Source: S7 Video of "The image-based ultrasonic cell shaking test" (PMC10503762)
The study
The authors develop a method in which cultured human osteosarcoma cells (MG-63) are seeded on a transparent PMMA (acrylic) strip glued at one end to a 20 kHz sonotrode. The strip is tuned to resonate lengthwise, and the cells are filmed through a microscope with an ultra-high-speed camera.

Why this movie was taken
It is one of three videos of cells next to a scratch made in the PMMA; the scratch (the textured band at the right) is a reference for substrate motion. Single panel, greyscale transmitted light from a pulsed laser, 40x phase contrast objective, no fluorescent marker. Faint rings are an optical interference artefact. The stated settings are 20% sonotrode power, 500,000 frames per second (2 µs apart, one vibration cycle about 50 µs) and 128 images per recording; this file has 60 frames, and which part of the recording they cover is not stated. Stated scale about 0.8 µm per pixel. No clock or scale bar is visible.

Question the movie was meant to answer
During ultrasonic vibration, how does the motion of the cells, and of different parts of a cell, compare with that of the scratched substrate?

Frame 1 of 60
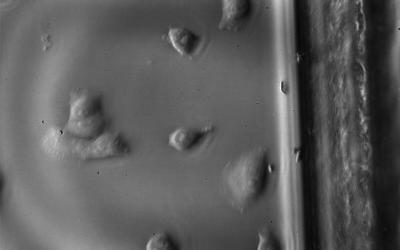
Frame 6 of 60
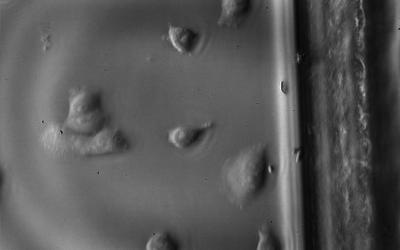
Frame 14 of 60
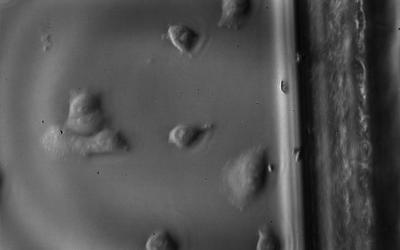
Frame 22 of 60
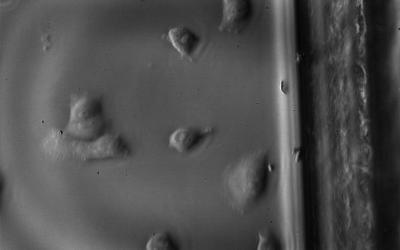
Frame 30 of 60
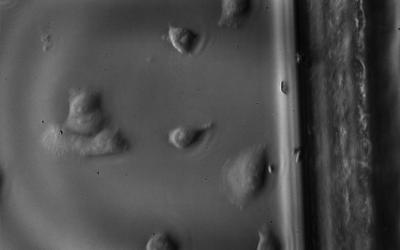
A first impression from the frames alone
One cell moves with two phases: the tip follows the plastic, the body moves less and turns late. Seen: the tip turns within about a frame of the scratch. The rounded body covers roughly 0.6 to 0.7 of the plastic's excursion and turns about 3 to 4 frames later (6 to 8 µs at the stated rate), at both ends of the stroke and again one cycle later. The process tilts steeply near frames 30 and 54 and lies flatter near frames 14 and 38. Known: flat adhered margins are driven directly by the substrate, while taller nucleus-bearing regions are driven through soft cytoplasm. Inference: the cell undergoes large recoverable shear within one 50 µs cycle. This answers the movie's question most directly.

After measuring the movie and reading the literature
Cell's thick body lags behind shaking plastic
When the plastic shakes 20,000 times a second, this cell's thin tip moves with it while its thick body moves about a third less and turns 5 to 8 millionths of a second late, an effect the source paper already reports for another cell.

What cannot be tested comes first: there is no focal series, nuclear label or height measurement, so the cause of the lag is inferred. The motion itself is clear.

The tapered cell in this movie has a rounded body and a thin process. The scratched plastic oscillates vertically at 20 kHz with an amplitude of 3.24 pixels (2.6 µm). With four different templates, the tip moves 0.97-0.99 as far and lags 10-12 degrees; the neck 0.78-0.81 and 25-29 degrees; the body 0.67-0.70 and 35-38 degrees; the inner, nucleus-like part 0.62-0.65 and 51-57 degrees. The delays recur at four of four turning points. So the first reader was right, although motion is graded rather than two-phase, and the process is flattest near frames 18-22 and 42-46, not 14 and 38.

Tracking error does not explain the lag: synthetic in-phase motion, with or without a static background, gave none, and a planted lag was recovered. Amplitude ratios are less secure, because three spread objects exceed the scratch by 13-23 per cent.

The effect is not universal. In this movie four of eight objects lag 35 degrees or more, two of them cut by the frame edge; the rest lag 1-26 degrees. In S1 one of five does (body 48-53 degrees); in S8 none of five regions. In S4 a compact body lags 52-67 degrees and a rounded cell 34, relative to a flat cell that may itself lag. In S6 the nucleus region trails the tip end by 40-49 degrees, with intermediate parts in order, though that tip end itself trails debris on the plastic. Overall, three of four other movies show it.

Two measurements go against a simple rule that thick parts lag and attached parts follow: a round pair in S1 lags only 18-21 degrees, and a process there that looks attached lags 40-44.

Soft cytoplasm sheared between an attached base and a taller body is the most likely cause. Shape change is visible, and a movie-wide optical or bending artefact would not give lags from 1 to 75 degrees in the same frames. A cell-specific optical shift remains possible. Inertia, viscosity and elasticity are not separated.

This is already in the source paper. It states that the attachment point follows the scratch and the body lags strongly, plots the body in Fig 18 and cites S7 as consistent. Related papers cover cells vibrated vertically near 32 kHz and modelled nuclear motion. What remains is numbers for this cell and the grading, seen in two of two cells where it was tested.

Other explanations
1) Stationary rings or dust biasing tracking: lowers amplitude but made no lag in the control. Under 3 per cent for the lag; matters for ratios. 2) Phase-contrast shading, lensing by a domed cell, or cell-specific out-of-plane tilt: not tested and not testable here. A movie-wide version is disfavoured by 1-75 deg spread among objects in the same frames; authors name bending and Poisson effects as possible errors. About 15-20 per cent as main contributor. 3) Inertia of nucleus/organelle mass alone (paper): compatible, not separable. 4) Lack of neighbours (paper): mixed. For: S8 connected cells lag under 10 deg, S7 cluster 1-26 deg. Unclear: the two bottom S7 cells lag 48-75 deg but are cut off, so their neighbours are unknown. Spreading and height are confounded with isolation.

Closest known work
Nearest: PMC10503762 (opened), same effect, cell line and set-up, S7 cited. Left as new: numbers for this cell and the stepwise tip-to-body grading. PMC6481704 (passages opened): amplitude and phase of single adherent HT-29 cells on vertically vibrating micro-resonators near 32 kHz, read as viscoelastic; vertical and one value per cell. PMC3948700 (passages opened): finite-element model of nuclear motion relative to the cell base at 30-100 Hz; model only. PMC10565720 (passages opened): image correlation in a cell near microbubbles at 5 million fps, MG-63 cultures; no substrate lag in the passages read.

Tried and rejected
Specks at the left of S7 as local substrate reference: nearly still, probably sensor or optics dirt; specks at (283,87) and (270,168) show small odd-phase motion. A dense lag map gave no output. Mean templates under-read amplitude: they gave 1.90 px for the right-hand spread cell but fixed frames give 3.9 px, and they under-read the S1 scratch; fixed-frame S1 scratch is about 4.4 px (3.5 µm), matching Fig 18. Weak tracks not relied on: left bright patch in S7 (residual 0.69 px), S8 process (0.1-0.15 amplitude), S6 lower foot and failed debris templates (residual up to 3.3 px). S4 feet lead the flat reference by 12-15 deg at 0.7-0.9 amplitude, so that reference may itself lag. The S8 low cell leads by 5-6 deg.

